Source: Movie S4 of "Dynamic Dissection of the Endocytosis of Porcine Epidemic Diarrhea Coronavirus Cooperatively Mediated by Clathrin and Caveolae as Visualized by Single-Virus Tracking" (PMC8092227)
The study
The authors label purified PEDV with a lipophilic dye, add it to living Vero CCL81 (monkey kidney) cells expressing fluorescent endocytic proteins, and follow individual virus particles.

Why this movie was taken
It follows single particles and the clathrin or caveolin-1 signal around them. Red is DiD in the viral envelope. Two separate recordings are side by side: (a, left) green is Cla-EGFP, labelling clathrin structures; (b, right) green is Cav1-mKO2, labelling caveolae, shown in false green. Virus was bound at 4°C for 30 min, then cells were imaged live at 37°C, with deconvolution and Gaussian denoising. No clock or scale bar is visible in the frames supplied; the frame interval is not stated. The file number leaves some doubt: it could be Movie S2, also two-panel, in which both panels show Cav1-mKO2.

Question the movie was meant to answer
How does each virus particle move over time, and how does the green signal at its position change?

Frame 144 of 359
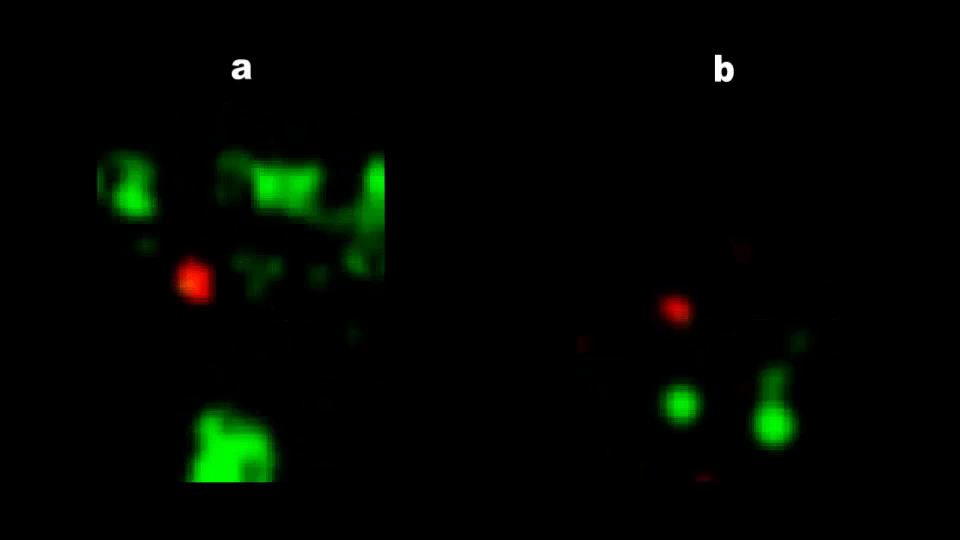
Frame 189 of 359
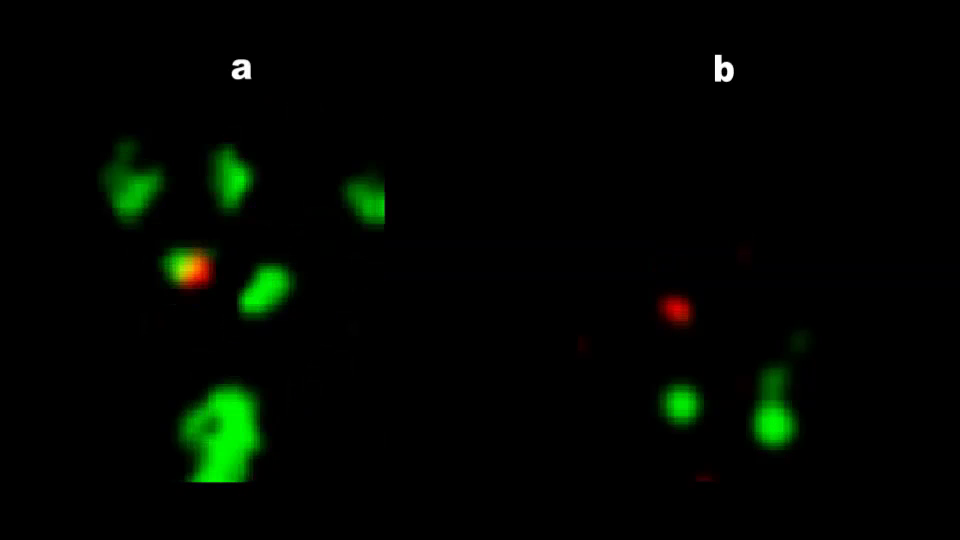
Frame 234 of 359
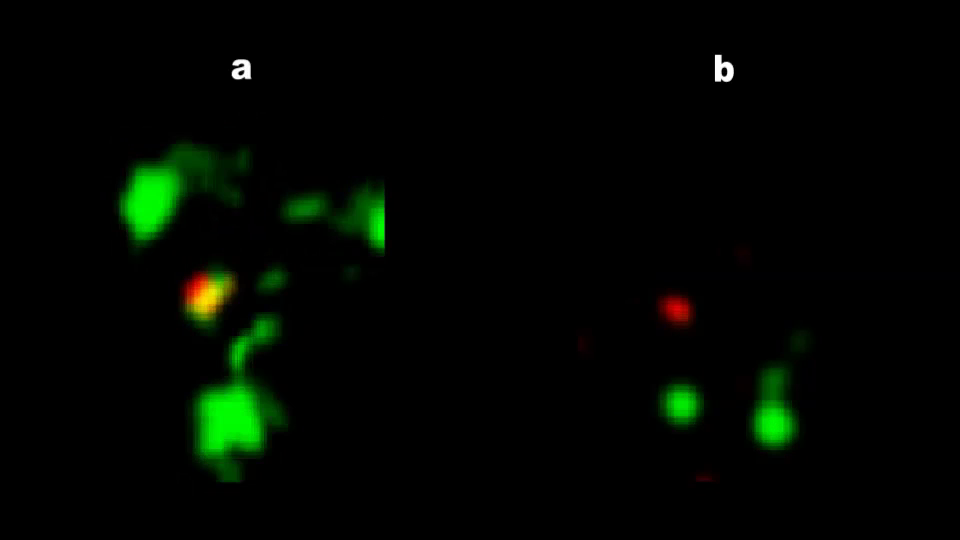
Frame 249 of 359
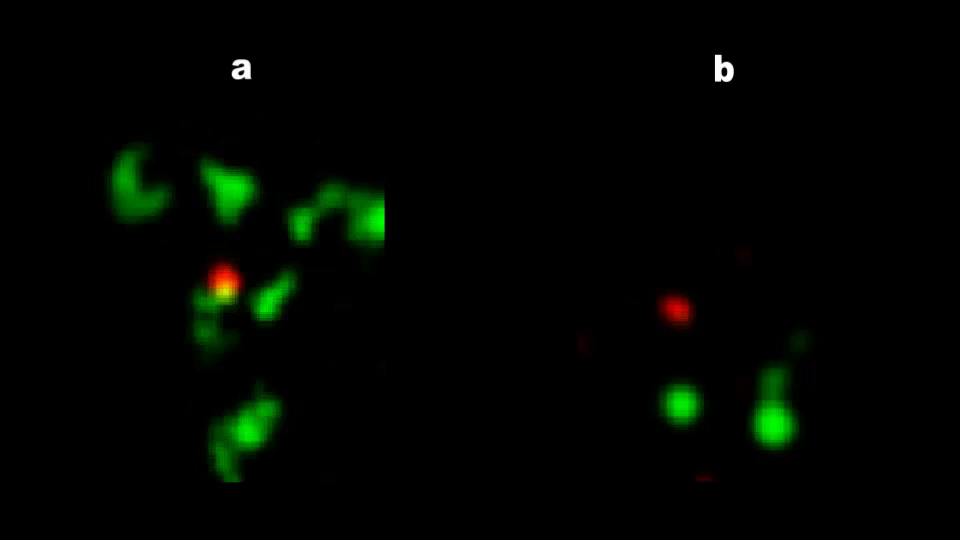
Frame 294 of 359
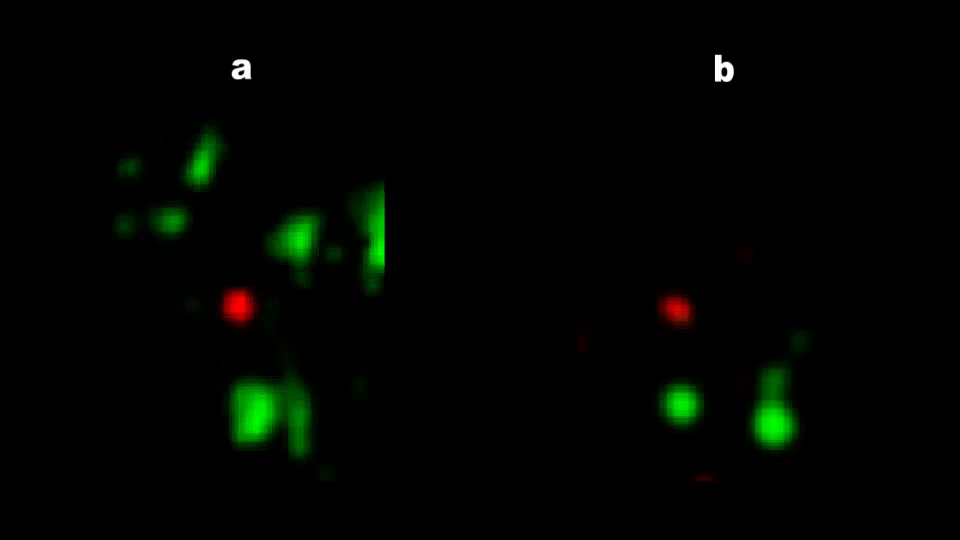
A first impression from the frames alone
One virion gains and loses clathrin many times without leaving its place. Seen: clathrin is weak at 133 and 144, strong at 174, one-sided at 189, almost all around the DiD at 195, weak and lateral at 205, strong at 215, reduced at 226, then long-lived until about 284. It returns at 318 and is gone by 328. Known: a productive clathrin pit normally gains coat and loses it once. Inference: either repeated abortive coats form at one attachment site, or clathrin-bearing membrane repeatedly visits a tethered virion. Repeats at one particle are more informative than one gain and loss, but focus explains part of the flicker.

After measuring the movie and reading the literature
One noisy clathrin episode, not many repeats
One virus particle gathers clathrin for about a minute and a half and loses it without being seen to enter; inside that period the apparent repeated gains and losses are single-image flicker of a kind that four of five neighbouring clathrin patches also show, and the paper already plots this episode.

A coronavirus particle on a monkey kidney cell acquires clathrin, loses it and is not seen to enter. Does it do this many times? For this one virion, the main episode is single; short contacts before and after it are possible. What could settle the mechanism (TIRF with an adaptor or auxilin marker, a surface-exposure test) does not exist for this particle.

The 359 frames are 144 images about 2 s apart. Green over the red particle is nearly absent at first, stutters at 134-159, is high on average from 166 to 284 (about 92 s), and falls by 286-289. The first reader's values are real, but the signal changes from one image to the next: 170, 43, 49, 193, 39 between 194 and 204.

Inside the episode a three-image median leaves one event. When I inserted complete gaps into the same trace, every gap of two images (3.9 s) or more was found, and 8 of 37 one-image gaps, so repeated longer losses would have been seen. The longest dim run is two images, as in shuffled data. Four of five neighbouring clathrin patches without virus vary as much overall (CV 0.44-0.51 against 0.52). The counter does find repeats elsewhere: some off-virion positions and a virion in Movie S3c.

Results against this reading: raw crossings in 130-344 number eight, matched or exceeded at only 3 of 54 positions. Over the whole film, smoothed counts run from one to four depending on disc and threshold. The virion's detrended variability (0.53) exceeds all five neighbours, though it falls to their level (0.35) if the disc follows the green peak. Focus explains part: sharpness correlates 0.56, brightness only 0.23, and several dips occur in normal images. Real clathrin exchange faster than about 4 s remains possible.

At 306-321 an elongated neighbouring patch touches the particle's side. Contact is seen; recruitment is not. One productive virion in each of S1b and S5a also flickers, with no low run over one image.

The source paper plots this particle in Fig. 8A-F as abortive clathrin endocytosis, with one jagged rise and fall, among 10 abortive of 45. Figs S1 and S2 show other virions. Serial pits at one spot and fluctuating plaques are known without virus (PMC2731173).

Conclusion: one main abortive clathrin episode, already published; the many repeats are mostly single-image flicker (about 75% that it is imaging noise).

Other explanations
1. Repeated complete abortive coats at one site (about 7%). For: raw count 8 in 130-344, matched or exceeded at only 3 of 54 positions; brief early recruitments at 141-159. Against: inside the episode no gap exceeds 2 images, and a complete 2-image gap would have been detected in 36 of 36 trials. 
2. Neighbouring clathrin-bearing structures visiting the virion. Likely for 306-321 and possibly part of 251-281, when green extends 20-30 px to the side; unlikely (about 10%) for the main episode, when green is mostly centred within 4-18 px of the virion in 168-246. 
3. A fluctuating clathrin plaque under the virion (about 15%). Plaques fluctuate faster than a pit lifetime (PMC2731173); four of five neighbours fluctuate alike, so real clathrin fluctuation common to the cell is not excluded. 
4. Centre or colour misregistration. Partial: a wider disc changes CV little (0.52 to 0.48), but following the green peak lowers detrended variability from 0.53 to 0.35. 
5. Whole-field focus or brightness alone. Partial: explains 209 and part of 221-229, not every dip.

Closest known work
Nearest: PMC8092227 (source, opened): the same particle, reported as one abortive clathrin event. Left as new: only that the trace is 144 images of strong image-to-image flicker, with brief early and late contacts; not a biological finding. PMC2731173 (opened): hot spots, i.e. sequential pits at one site, and fluctuating plaques, without virus, with auxilin bursts marking each uncoating; the first reader's idea in known form. PMC2592694 (opened): dengue virions join pre-existing pits, clathrin colocalised 83 s on average, one gain and loss, then entry; similar duration, different outcome. PMC2667253 (opened): VSV nucleates coats; particles that failed to move after clathrin loss were excluded from its analysis. PMC6266293 (opened): baculovirus at pre-formed pits, one gain and loss. PMC7192580 (abstract only, not opened): separating abortive coats from true pits.

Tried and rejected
Treating 359 frames as independent: only 144 are distinct. First tracker gave zero red at 189, 274, 276 and 321; replaced by a smoothed-peak tracker with none. Six patch seeds in a check were only five patches (two seeds gave the same one); corrected in a check. Peak-following for patches but red-following for the virion was an unequal comparison; repeated with smoothed paths and with green-following for both. Field dimming as sole cause: correlation 0.23. Random positions as a clean null: 0-11 raw events depending on local clathrin. S1a failed; redone in a check, virion lost after about frame 91, not used. S3c gap checked by eye: first rise diffuse.

